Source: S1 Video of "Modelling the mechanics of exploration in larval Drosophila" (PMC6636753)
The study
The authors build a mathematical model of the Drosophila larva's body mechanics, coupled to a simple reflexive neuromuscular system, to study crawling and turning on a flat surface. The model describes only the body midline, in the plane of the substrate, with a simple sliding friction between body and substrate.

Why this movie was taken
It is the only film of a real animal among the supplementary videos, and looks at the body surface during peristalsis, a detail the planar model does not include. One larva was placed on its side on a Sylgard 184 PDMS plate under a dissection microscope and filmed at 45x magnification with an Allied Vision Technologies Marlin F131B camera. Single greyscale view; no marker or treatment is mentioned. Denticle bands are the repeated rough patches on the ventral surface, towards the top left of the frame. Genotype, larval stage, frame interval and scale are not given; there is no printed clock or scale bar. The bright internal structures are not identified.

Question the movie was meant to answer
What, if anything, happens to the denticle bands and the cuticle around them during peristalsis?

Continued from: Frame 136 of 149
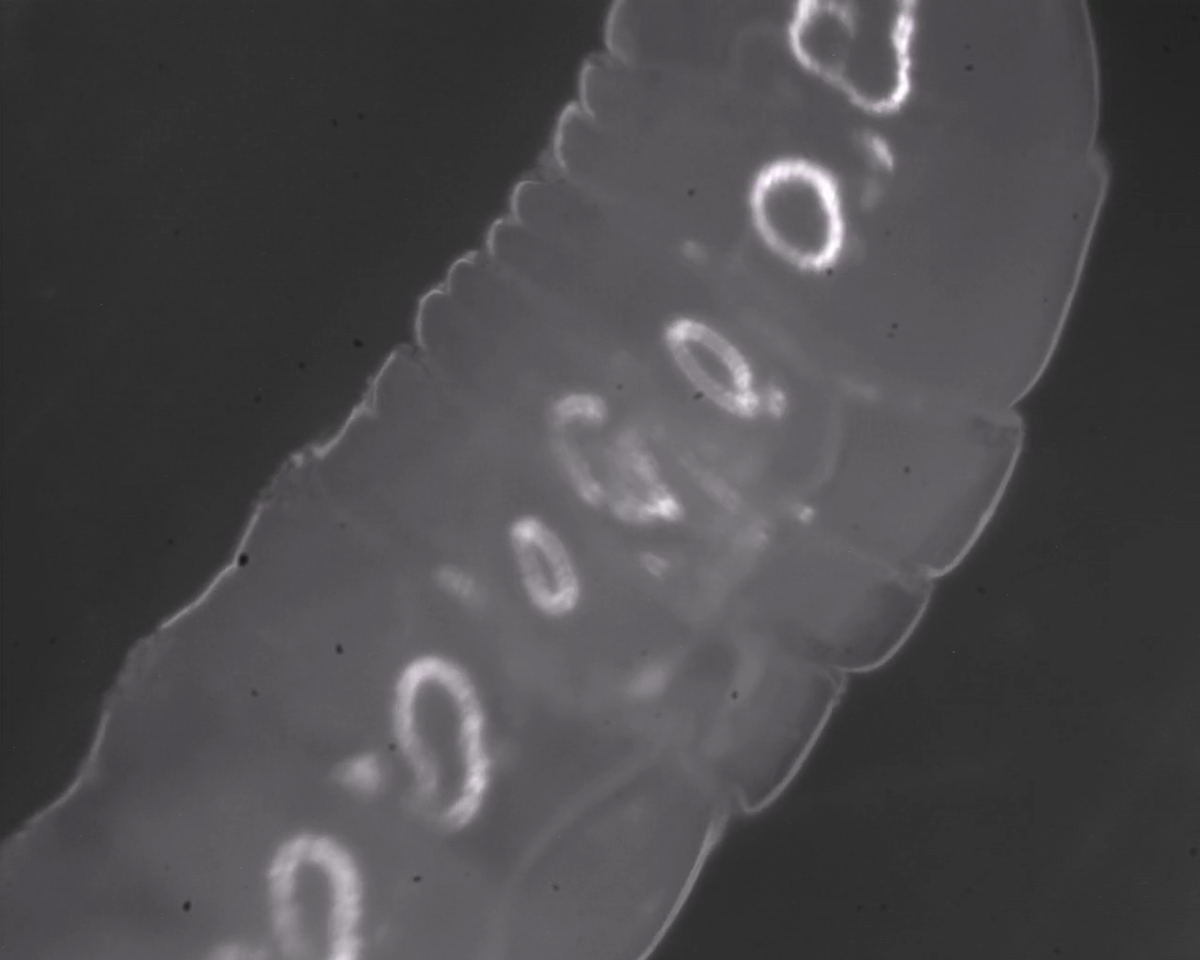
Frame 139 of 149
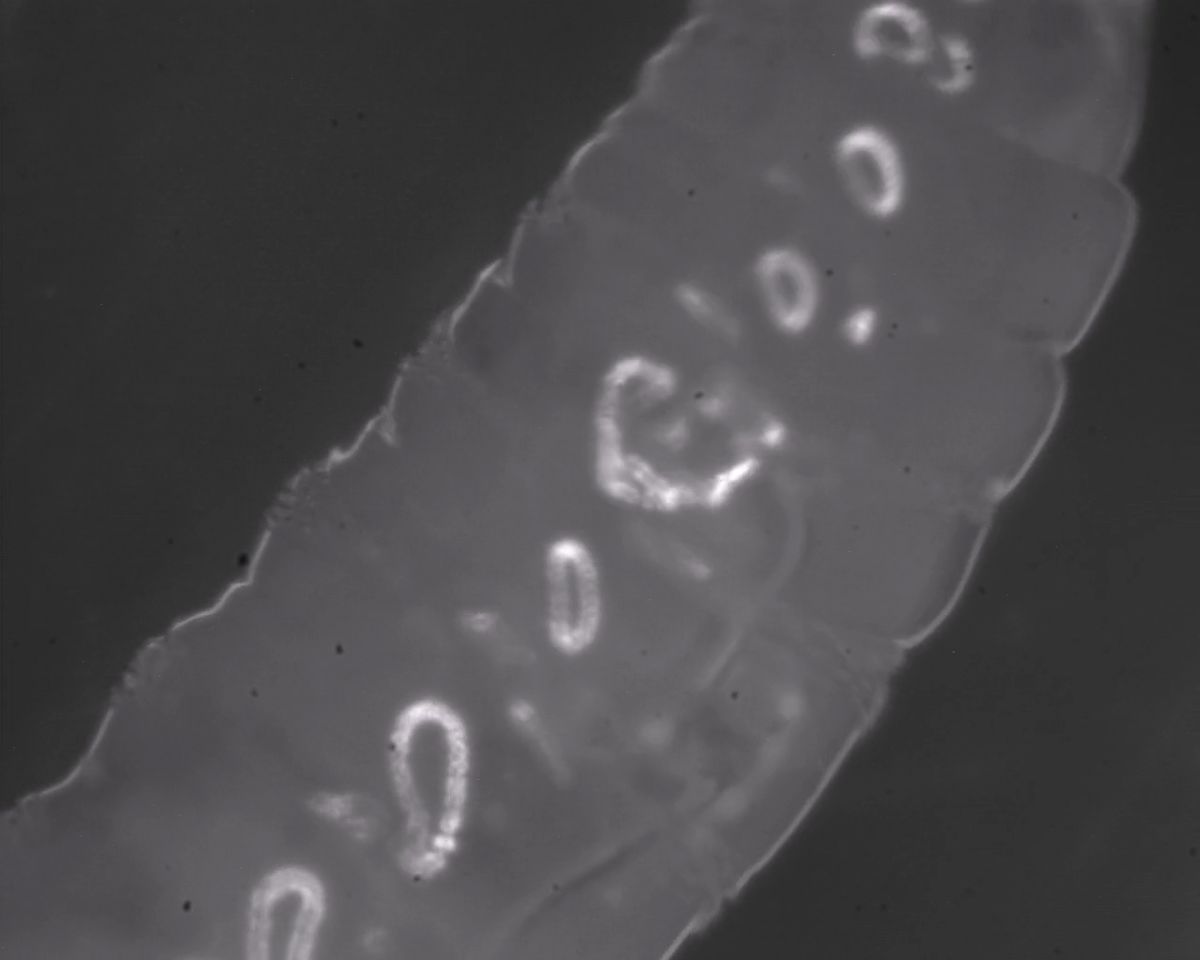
The third wave is leaving the ventral side while the dorsal wall toward the broader end still shortens, so the front of the larva swings dorsally, as at the end of both earlier waves. The tight ventral scallops soften, then open into longer arcs. Rough denticle patches return at intervals along this wall, most clearly late in the interval, though small flaps still overhang some borders. Muscles there are probably relaxing, letting haemolymph pressure unroll the tucked bands.

On the dorsal side, the leading segment shortens by about a third and the next by nearly a fifth. The one behind lengthens by about two-fifths, mostly late, and a deep crease farther back flattens out. Dorsal muscles thus seem to relax later than ventral ones at this level.

The front loops now move forward and dorsally, with the foremost still crowding. Those behind spread apart and the rear ones slip slightly back, again matching local wall strain and favouring tethered tracheae. The C-shaped loop's sharpening and the front loop's shrinkage probably reflect tilt through focus.

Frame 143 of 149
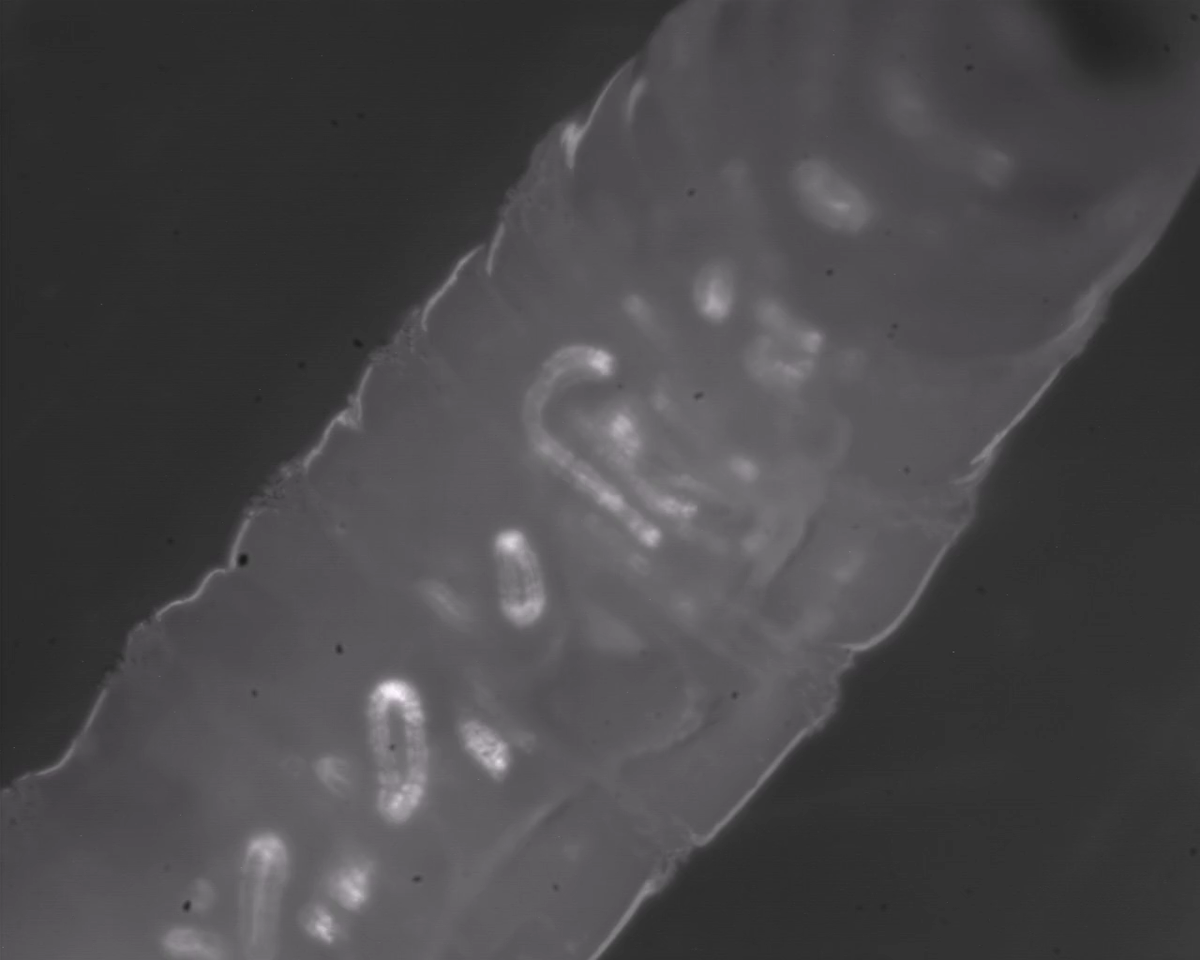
The third wave ends with the dorsal wall re-extending. The front bulges flatten, and two dorsal segments behind the leading one lengthen by nearly a third, while the already extended segment behind them gives up almost a fifth of its length. Dorsal muscles are probably releasing tension here, letting haemolymph pressure and cuticle elasticity restore length. The front loops briefly continue forward and dorsally, then turn back and swing ventrally.

The mid-body also narrows slightly and shifts ventrally. Its denticle bands stay exposed and hardly slide along the body, but they too move ventrally, with the dorsal wall and the loops moving about twice as far. New tube segments appear dorsal to the rear loops. The same narrowing, shift and tube segments closed both earlier waves, so they look like part of each reset; a slight roll may add to it, but is not needed to explain the loops' shift. The front loops blur as this part tilts out of focus, and a dark, unfocused body appears briefly toward the broader end, as after both earlier waves. Pigmented mouthparts are possible, but it could be shadow.

Nearest the broader end, thin ventral flaps sharpen beside rough denticle relief, resembling the slight refolding after the second wave. Slack left by straightening could cause this.

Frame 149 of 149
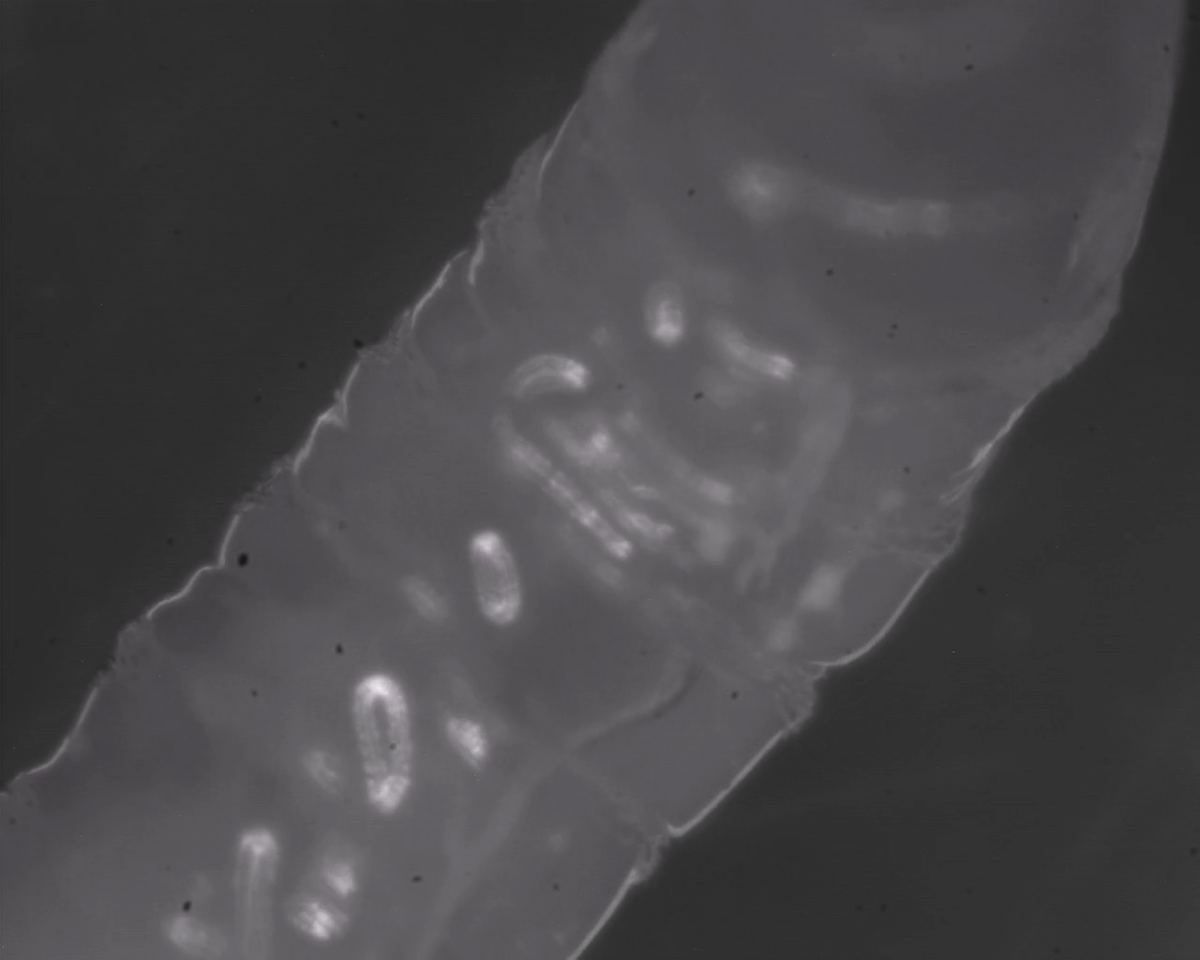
The third wave has passed, and the larva finishes straightening: its front swings ventrally, mostly early in the interval, then barely moves. The mid-body dorsal segments keep their length to within about a twentieth, so re-extension there is complete. Mid-body denticle bands stay exposed and shift only slightly, and the rear loops do not surge forward, so no fourth wave is evident.

Near the broader end, the sharpest ventral flap flattens and rough relief remains. It opens during a ventral swing, so slack from straightening alone does not explain it; twist or incomplete refilling may contribute. The overlap that remains closely resembles the first frame, so it is probably a standing fold. The front loop becoming a transverse bar and the C-shaped loop breaking again probably reflect tilt through focus.

Across three waves, the ventral cuticle tucked the denticle bands from profile and then returned them, both from rear to front; two neighbouring mid-body bands closed and reopened in nearly the same places each time. The planar model omits this out-of-plane folding; whether it alters grip remains untested in this sideways larva.

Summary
A larva crawls by sequential contraction of segmental muscles, with haemolymph and elastic cuticle restoring each segment's length. Three contraction waves passed along this body, under way by frames 9, 65 and 120, about 55 frames apart; real time is unknown, and frames are probably missing just before 79. All ran from the narrower toward the broader end, so they are forward waves if the broader end leads to the head, which is never clearly visible.

Each wave opened with rear and front contents advancing together, farther than the mid-body wall. As it entered the mid-body (13–28, 70–79, 123–132), ventral cuticle buckled into tight scallops and the denticle bands closed between them, rear band first. Behind the wave the wall reopened and the bands reappeared, from the narrower end forward (30–36, 81–87, 136–139). The dorsal wall near the broader end re-extended slightly later (46, 106, 143), swinging the front ventrally. Internal loops crowded and spread with local body-wall shortening. Mid-body bands ended within about a tenth of a segment of where they began, so repeated peristalsis produced little net progress in this posture. Muscle activity and pressure are inferred.

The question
Largely answered. During peristalsis the denticle bands do not merely travel with the body. The smooth cuticle on either side rounds up and meets over each band, which becomes a cleft, leaves the profile and later reopens in nearly the same place. Two neighbouring mid-body bands can be followed through this in all three waves: closing by about frames 20 and 28, 76 and 79, 128 and 132; reopening by about 32 and 34, 82 and 84, 136 and 138–140. That makes inward tucking the best reading and chance tilt unlikely, though body roll may contribute near the broader end. Side views of larvae crawling through agarose-lined pipettes show the same inversion of each band into a pocket, lifting denticles off the substrate during the swing (PMC11265794). With this larva on its side, the movie itself cannot show whether folding lifts denticles off the ground or changes grip.

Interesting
1. Ventral folds flatten a few frames before nearby dorsal segments re-extend (36, 83–87, 139). Dorsal longitudinal muscles may relax later, or missing ventral contact may permit bending. Confidence: moderate for the lag, since dorsal and ventral landmarks of one segment were not matched; low for its cause. Image calcium in dorsal and ventral muscles, in side-lying and normally crawling larvae.

2. Similar notches and flaps are present at rest in frames 1 and 149, after three cycles, and one notch between two bands persists between waves. Cuticle may have preset fold lines, set by stiffness differences or muscle attachments. Confidence: moderate. Mark the cuticle to track folds, map stiffness, and compare larvae with altered denticle patterning.

3. Loops lead the mid-body wall at the onset of all three waves (9, 65, 120), by two to three times, with front and rear moving together. This fits the piston phase described in forward crawling (PMC9199175). Loops later follow local strain and return near their starting places. They may be tethered tracheae pushed by haemolymph; gut or other viscera remain possible. Confidence: high for movement, low for identity. Label tracheae, feed a gut dye, and image both in three dimensions.

